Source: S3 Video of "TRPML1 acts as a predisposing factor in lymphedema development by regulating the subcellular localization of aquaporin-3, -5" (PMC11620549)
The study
The authors use cultured human lymphatic endothelial cells (HLECs) and a mouse tail lymphedema model to test whether TRPML1 affects where aquaporins sit in the cell, how permeable the cells are to water, and tissue swelling and inflammation.

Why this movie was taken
It is one of five matching movies (untreated control, ML-SA1, ML-SI1, ML-SA1 plus ML-SI1, BafA1). This one shows the group given ML-SI1 alone, a TRPML1 inhibitor (25 µM, 30 min). HLECs were pre-loaded with Calcein-AM, which gives green fluorescence inside the cells; the authors use calcein fluorescence as a readout of membrane water permeability. Single panel, inverted fluorescence microscope, 400×. The hypotonic stimulus was applied almost simultaneously with the start of recording. Methods: one image per second for 7.5 min, with images composited into a 15 s video; the exact real time per movie frame is unsure. No clock or scale bar is visible in the supplied frames.

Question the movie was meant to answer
Does calcein fluorescence in ML-SI1-treated cells change after a hypotonic stimulus, and if so, when and where in the cells?

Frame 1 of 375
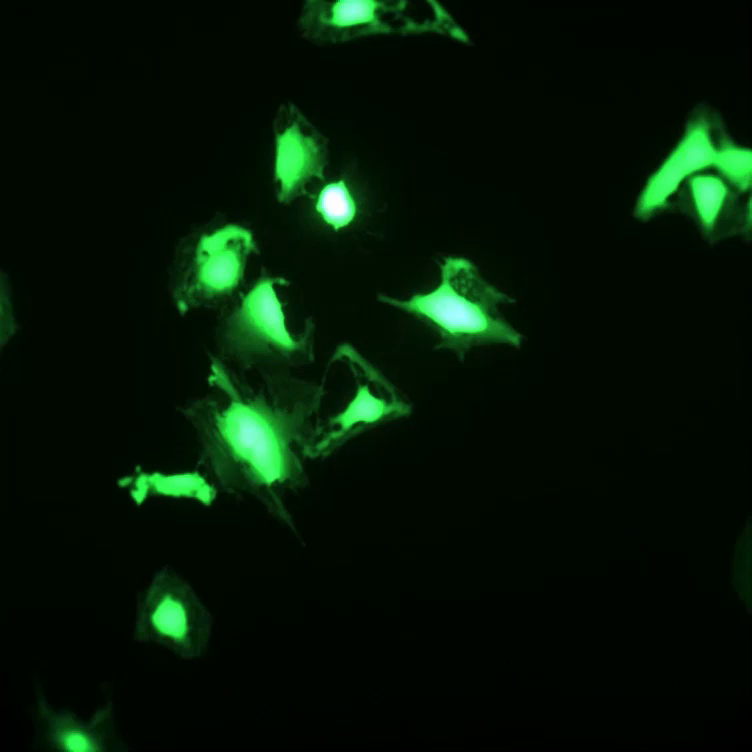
These lymphatic endothelial cells are alive enough to hold their dye: their esterases have cleaved Calcein-AM, and intact plasma membranes trap the charged product. Normally, hypotonic medium draws water in through the lipid bilayer and through any aquaporins at the surface, so the cell swells until ion and solute loss lets it recover volume. TRPML1 releases calcium from lysosomes, and the study asks whether this controls how much aquaporin-3 and -5 reaches the membrane. Here ML-SI1 has inhibited the channel, and calcein is the readout of water entry: swelling dilutes it, but can also relieve its quenching, so the direction of change is not guaranteed.

The cells are sparse and mostly spread, with few neighbour contacts. Calcein fills the thick cell bodies around the nucleus brightly and the thin lamellae faintly, a difference that widefield imaging produces from thickness alone. Dark, dye-excluding spaces interrupt several cells; the small round ones in one cell are probably vesicles or vacuoles, while larger ones may be gaps between cytoplasmic strands. One compact, rounded cell is probably poorly attached or stressed, and its near-saturated signal could hide a further rise. With the stimulus only just applied, this is effectively the baseline; no response can be judged yet.

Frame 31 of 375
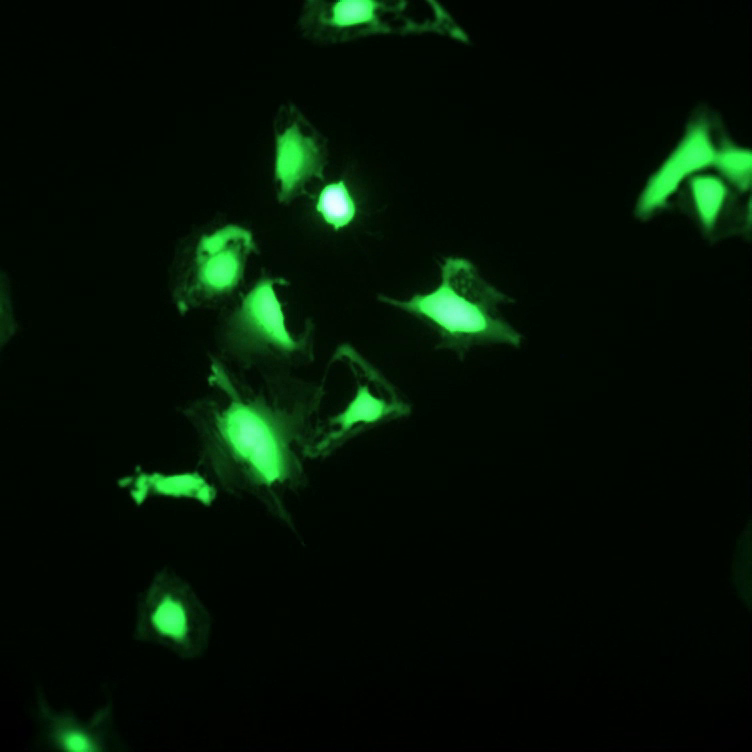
The ML-SI1-treated cells lose calcein signal quickly from the start: wherever the dye is not saturated, about a fifth of it is gone after roughly half a minute, if the movie is evenly timed. Thin lamellae, fine processes and thicker cytoplasm lose nearly the same share. Only the centres of the cell bodies seem to hold up, because they are still saturated. Cell outlines and attachments stay essentially fixed, with no rupture, and the dark round spaces in the spindle-shaped cell remain.

Water entry could dilute the dye, but an equal loss in thin and thick cytoplasm is weak evidence for it. A widefield microscope collects light through most of the cell's thickness, so a cell that swells upward over the same footprint keeps nearly the same amount of dye in each column. Bleaching fits the shared loss most simply; dye export could also contribute. No clear brightening from relieved quenching appears, although swelling can finish within about a second in kidney collecting-duct cells [PMC2809319], too fast for this recording to resolve. Slow water entry under TRPML1 inhibition is possible, but needs the matching control.

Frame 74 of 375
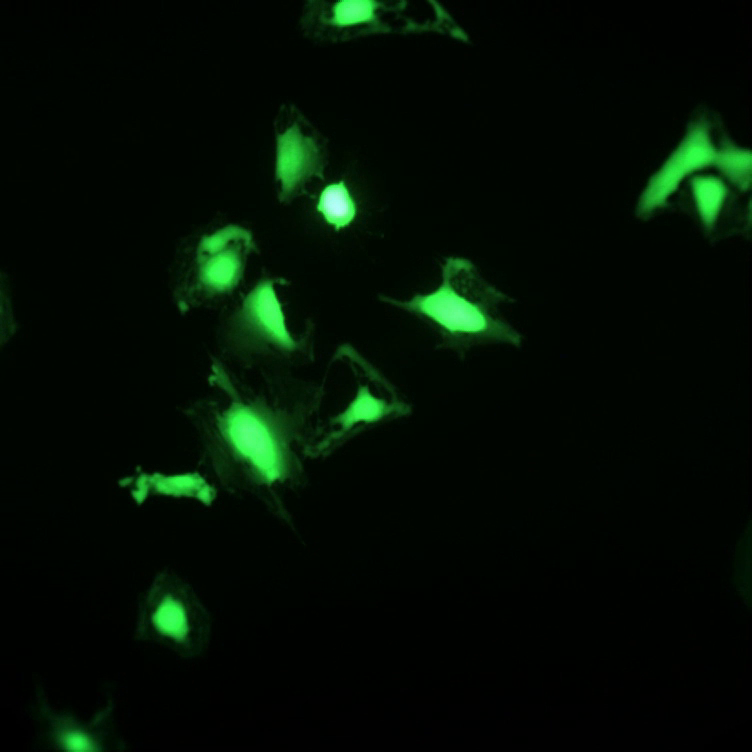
The ML-SI1-treated cells keep losing calcein together, and unsaturated cytoplasm now holds only a little over three-fifths of its starting signal. The loss is smooth, with no bursting or detachment. The saturated bodies of the spindle-shaped and rounded cells also dim, so neither shows a hidden brightening. Footprints barely change, and the round dark spaces in the spindle-shaped cell persist.

A small local change now begins on top of this fade. One or two faint beads start to stand out on a fine filament beside the rounded cell and on the thin processes of the cell cut off by the edge of the field, below the others. They gain signal while the cytoplasm around them loses it, so dye-filled cytoplasm is probably collecting in small swellings or blebs there.

If the movie spans 7.5 minutes evenly, about a minute and a half has passed. Thin processes have much membrane for little volume, so early water entry could show there first, but ordinary beading or retraction of a fine process could look alike. The shared fade still fits bleaching at least as well as dilution.

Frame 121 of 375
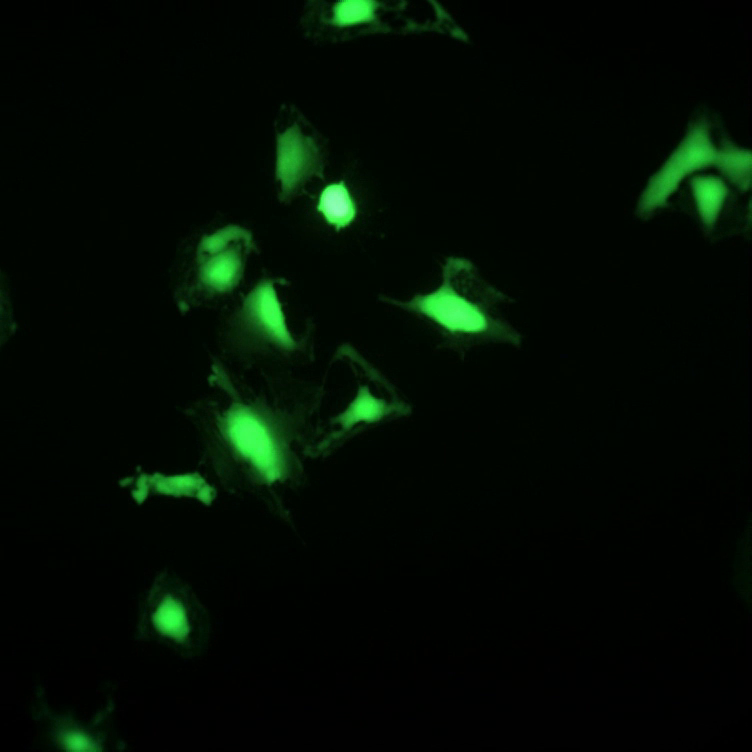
The ML-SI1-treated cells start to form beads at their thin margins while calcein falls everywhere else, to about half of its starting level in unsaturated cytoplasm. The beads on the processes of the partly visible lower cell brighten, the one on the filament beside the rounded cell becomes distinct, and a small swelling begins along the trailing process of the large spread cell. Similar spots brighten in cells at the borders of the field. Because they gain signal as their surroundings dim, they are real local accumulations of dye-filled cytoplasm, not features merely uncovered by fading.

The bodies of the spindle-shaped and large spread cells lose most of their near-saturated centres. Cell outlines and the dark round spaces in the spindle-shaped cell stay put, so membranes remain intact.

At roughly two and a half minutes, if timing is even, these beads are the first change that bleaching cannot explain. In other cells, hypotonic swelling can lift the membrane into small blebs without changing the footprint [PMC7750460]; here that is a plausible reading, but few sites are involved and a process can also bead as it retracts. No reversal of the general fade is visible.

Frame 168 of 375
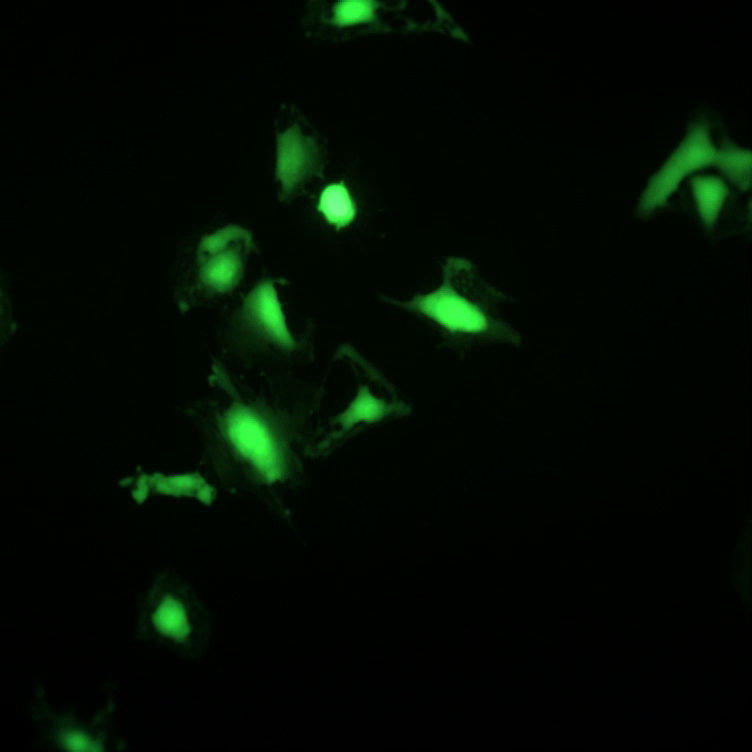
The ML-SI1-treated cells now carry distinct round beads at several thin margins. One stands out on the trailing process of the large spread cell, another grows at that cell's edge next to the lumpy, probably retracted cell, and a row of smaller ones appears along the lamellar margins between the large spread cell and the wedge-shaped cell behind it. They brighten against a falling background, so cytoplasm is moving into small local swellings. Their round form and their place at edges and processes fit blebs or beads on thin processes; calcein alone cannot tell these from dye-filled vesicles.

Elsewhere calcein drops to about two-fifths of its starting level, at a similar pace in lamellae and in the parts of the cell bodies that are no longer saturated. Cell footprints hold, so membranes still retain dye.

At a little over three minutes, if timing is even, the cells show two separate behaviours. The shared fade, alike in cells of very different shape, modestly favours bleaching. The beads appear at only some margins and at staggered times, which suggests a weak, patchy mechanical response, possibly to slow water entry under TRPML1 inhibition.

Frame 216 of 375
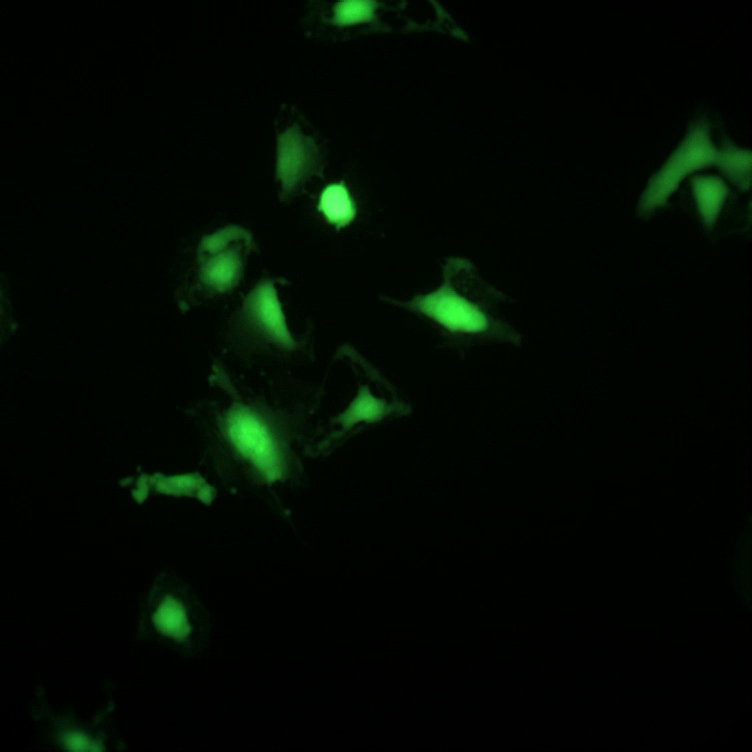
The ML-SI1-treated cells keep their margin beads, and some still grow. The bead beside the lumpy cell becomes brighter and the one at the edge of the wedge-shaped cell is filling, while the bead on the large spread cell's trailing process reaches its peak. New swelling is therefore slowing but has not stopped. Main cell footprints and the dark round spaces in the spindle-shaped cell are unchanged.

The general calcein signal falls to about a third of its starting level. As the body of the large spread cell leaves saturation it looks mottled, probably because the nucleus and dye-poor organelles divide the cell interior unequally. This need not mean that vacuoles are forming.

At a little over four minutes, if timing is even, the cells give no sign of bead retraction or of a rebound in calcein. Hypotonic blebs in another cell line retracted within five minutes [PMC7750460], so persistent beads here could mean slow volume recovery, or stable beading of thin processes that has little to do with recovery. Low water permeability under TRPML1 inhibition could make the swelling small and late, but this field alone cannot show it. Bleaching or dye export remains sufficient for the shared fade.

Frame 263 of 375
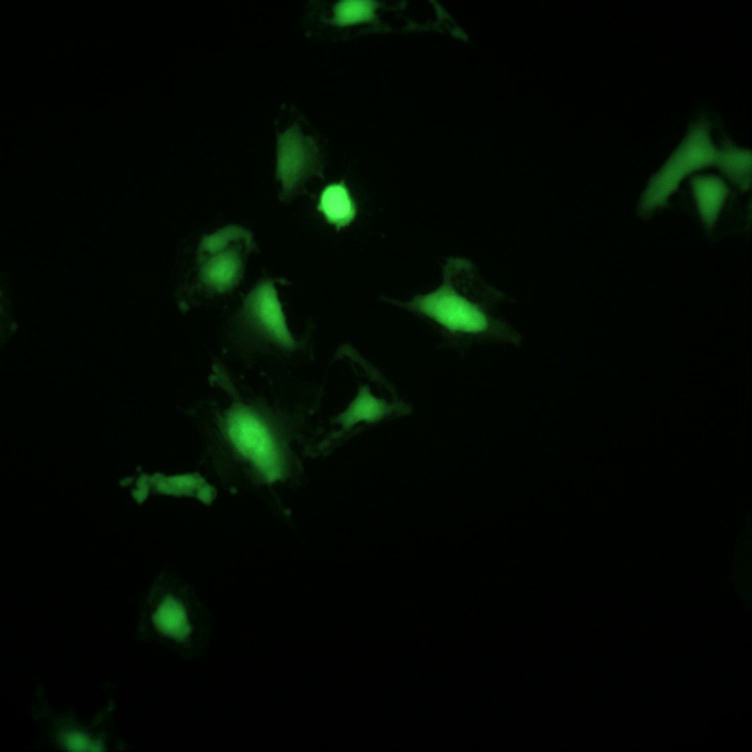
The ML-SI1-treated cells settle into a slower phase. Unsaturated calcein falls by roughly another eighth of what remained, by nearly the same share in bodies and lamellae of different cells, so the loss is steady and well above flicker. There is again no step, rebound or bursting.

Most beads on processes and margins persist but no longer brighten; the bead beside the lumpy cell passes its peak, while the one at the edge of the wedge-shaped cell still gains a little. The large spread cell keeps the same mottled pattern, which supports stable dye-poor organelles rather than growing vacuoles, and the spindle-shaped cell keeps its dark round spaces.

Bleaching would fade thin and thick parts of every cell alike, as seen here, and slows because each exposure destroys a share of a shrinking dye pool. Water entry that was tailing off could also stop bead growth, but need not produce such an even fade. At a little over five minutes, if timing is even, late swelling large enough to move the main cell edges or break membranes is not seen. Low water permeability under TRPML1 inhibition remains possible.

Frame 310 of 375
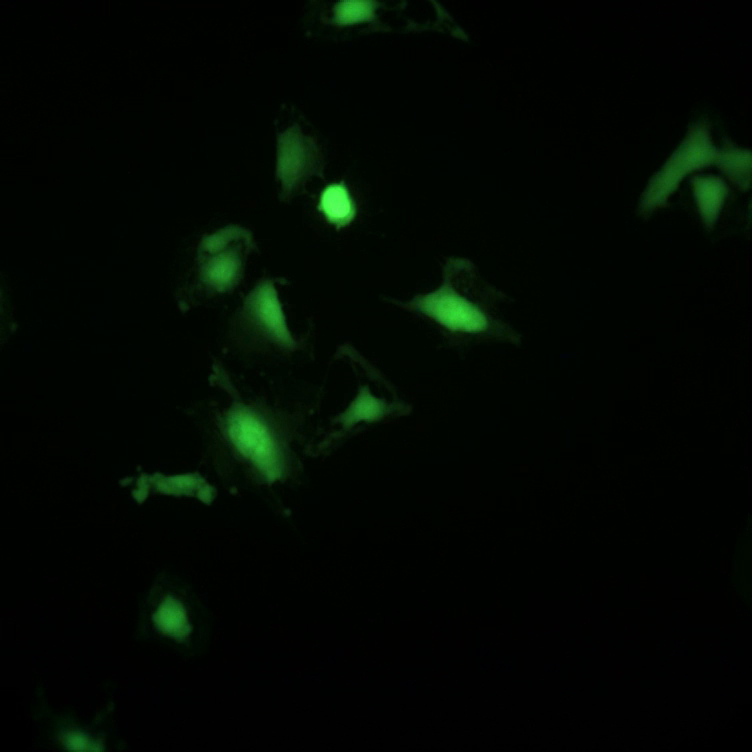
The ML-SI1-treated cells continue the even fade, losing about another tenth of their remaining calcein in bodies and lamellae alike. No cell shows a step or rebound. The rounded cell is bright enough to stay saturated at its centre, but its less saturated signal falls as well, so it hides no recovery.

The margin beads remain. The one at the edge of the wedge-shaped cell reaches its greatest brightness, and most others dim along with the cytoplasm, so they probably stay connected to it or bleach at the same pace. No new crop of blebs appears, and the dark round spaces and the mottled body of the large spread cell persist.

At a little over six minutes, if timing is even, the mechanical response looks complete and small: a few beads on thin margins, without wholesale blebbing of cell bodies. The continuing fade is easier to explain by bleaching or dye export than by water still entering, since osmotic water flow usually settles sooner. Low water permeability under TRPML1 inhibition could keep swelling mild, but this remains unproven.

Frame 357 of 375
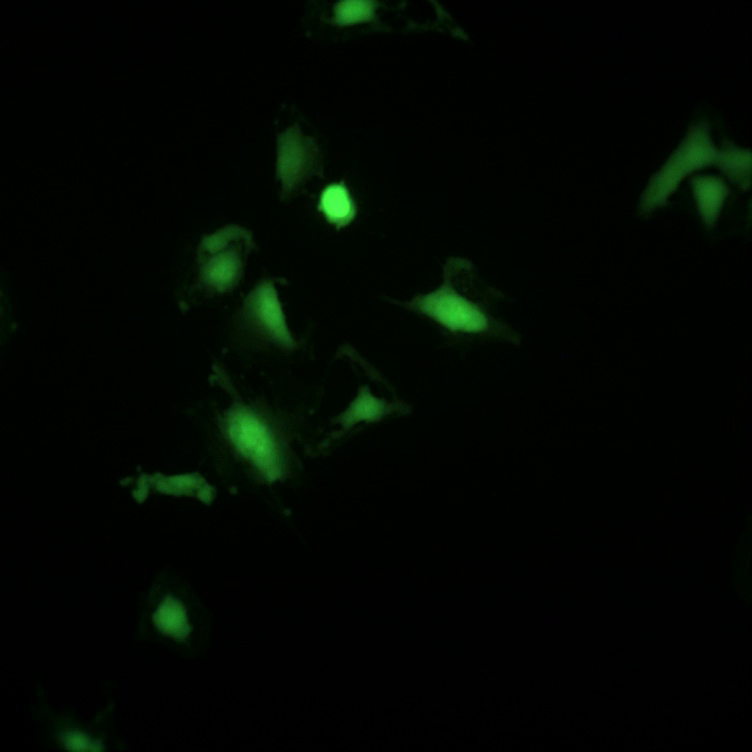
The ML-SI1-treated cells still lose calcein, by a little under a tenth of what remained, and unsaturated cytoplasm is now near a quarter of its starting level. No cell swells outward, bursts or rebounds. The thinnest processes are close to the background, but beads on the large spread cell's trailing process, beside the lumpy cell and at the wedge-shaped cell's edge remain visible. The mottled body of the large spread cell also persists.

At about seven minutes, if timing is even, the cells have shown a smooth fade shared by lamellae and bodies, fastest early, and a few beads that arose at thin margins from about one and a half minutes onward and mostly stayed. Membranes stay intact. The even fade is what bleaching or dye export would give. The beads could be mild, slow swelling, as low water permeability from fewer surface aquaporins might produce, or beading of thin processes from another cause. This movie shows neither aquaporins nor cell volume, so the comparison with untreated and ML-SA1 cells must decide.

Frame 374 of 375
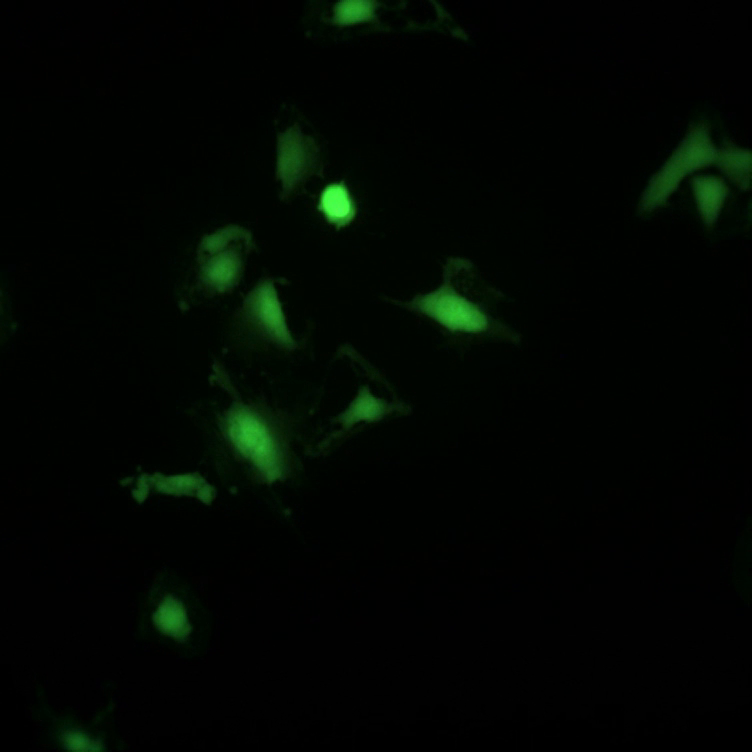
The ML-SI1-treated cells change little over these last seconds. Calcein slips by a few per cent, continuing the same smooth fade, and every cell body, remaining bead and dark round space keeps its shape, so the plasma membranes still hold dye and the cells stay attached.

There is no late rebound, swelling or leak. A smooth calcein trace does not show that the cells have reached osmotic balance, because widefield calcein would miss cells thickening upward, and volume recovery could be complete or never have been needed. The beads that persist at thin margins are the only change that might report swelling; they have not been drawn back into the cells by the end. Bleaching or dye export could account for the general fade. Reduced water entry through fewer surface aquaporins is the authors' kind of explanation, but it is a guess from this movie alone; a faster or larger response in matching untreated cells would be needed to support it.

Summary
Hypotonic medium draws water into lymphatic endothelial cells through the lipid bilayer and any surface aquaporins. The study asks whether TRPML1, a lysosomal calcium channel blocked here by ML-SI1, controls aquaporin placement. Calcein reports this indirectly: swelling may dilute it or relieve its quenching, while a widefield column through an upward-swelling cell may barely change.

The ML-SI1-treated cells do two things. First, calcein fades smoothly. In unsaturated cytoplasm it falls to about 62% of its starting level by frame 74, 35% by frame 216 and 24% by frame 374 (1.5, 4.3 and 7.5 minutes if timing is even). Once bodies leave saturation, they and the lamellae lose the same share. Second, from about frame 74 a few round beads appear at thin margins and processes and brighten against the fade. Most peak between frames 97 and 235, one near frame 289, and many persist to the end. No cell bursts, detaches or visibly expands its footprint.

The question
Calcein does change after the stimulus, in two ways. The general signal falls from the start, fastest early, in all cells including the rounded one, and never rebounds. Local signal rises at scattered beads on processes and lamellar edges, mainly between about 1.5 and 5 minutes.

The companion movies help to read this. Untreated and BafA1-treated cells also fade smoothly, to about 15% and 18% in unsaturated cytoplasm, so the fade is not specific to ML-SI1 and looks mostly like bleaching or dye loss. ML-SI1 cells fade least, but one field per group with unknown exposure cannot make that a permeability result. In the ML-SA1 movie, by contrast, well over a hundred bright round spots burst out around nearly all cells by about frame 40-60 and shrink by frame 168. The same search finds nine in the ML-SI1 field, eight with both drugs, and none in the untreated or BafA1 fields. ML-SI1 alone thus lacks the fast, massive ML-SA1 response and shows only a sparse, slower version of something similar. That does not show that ML-SI1 lowers water permeability below the untreated level: no pre-stimulus baseline, isotonic recording or volume measure is supplied.

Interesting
1. The beads gain dye while nearby cytoplasm loses it, so fading alone does not reveal them. They may be blebs: in another cell line, hypotonic blebs form within a minute and retract within five, with the footprint looking alike [PMC7750460]. Here they come later and mostly stay, so beading of thin processes or dye-filled vesicles remain possible. Their growth is fairly certain; their cause is not. A membrane dye with isotonic controls could test this.

2. Lamellae and bodies fade in proportion once saturation is excluded. That favours a cell-wide cause such as bleaching over cytoplasm shifting from lamella to body. Confidence is moderate to high for the equal fade, moderate for the cause. Repeating the recording with fewer exposures would separate bleaching from dilution.

3. The spindle-shaped cell's round dark spaces persist without obvious enlargement. They may be dye-excluding vacuoles or endolysosomes, possibly related to TRPML1 inhibition. Their persistence is moderately certain; their identity is a guess. LAMP1 labelling and counts before and after ML-SI1 would test it.

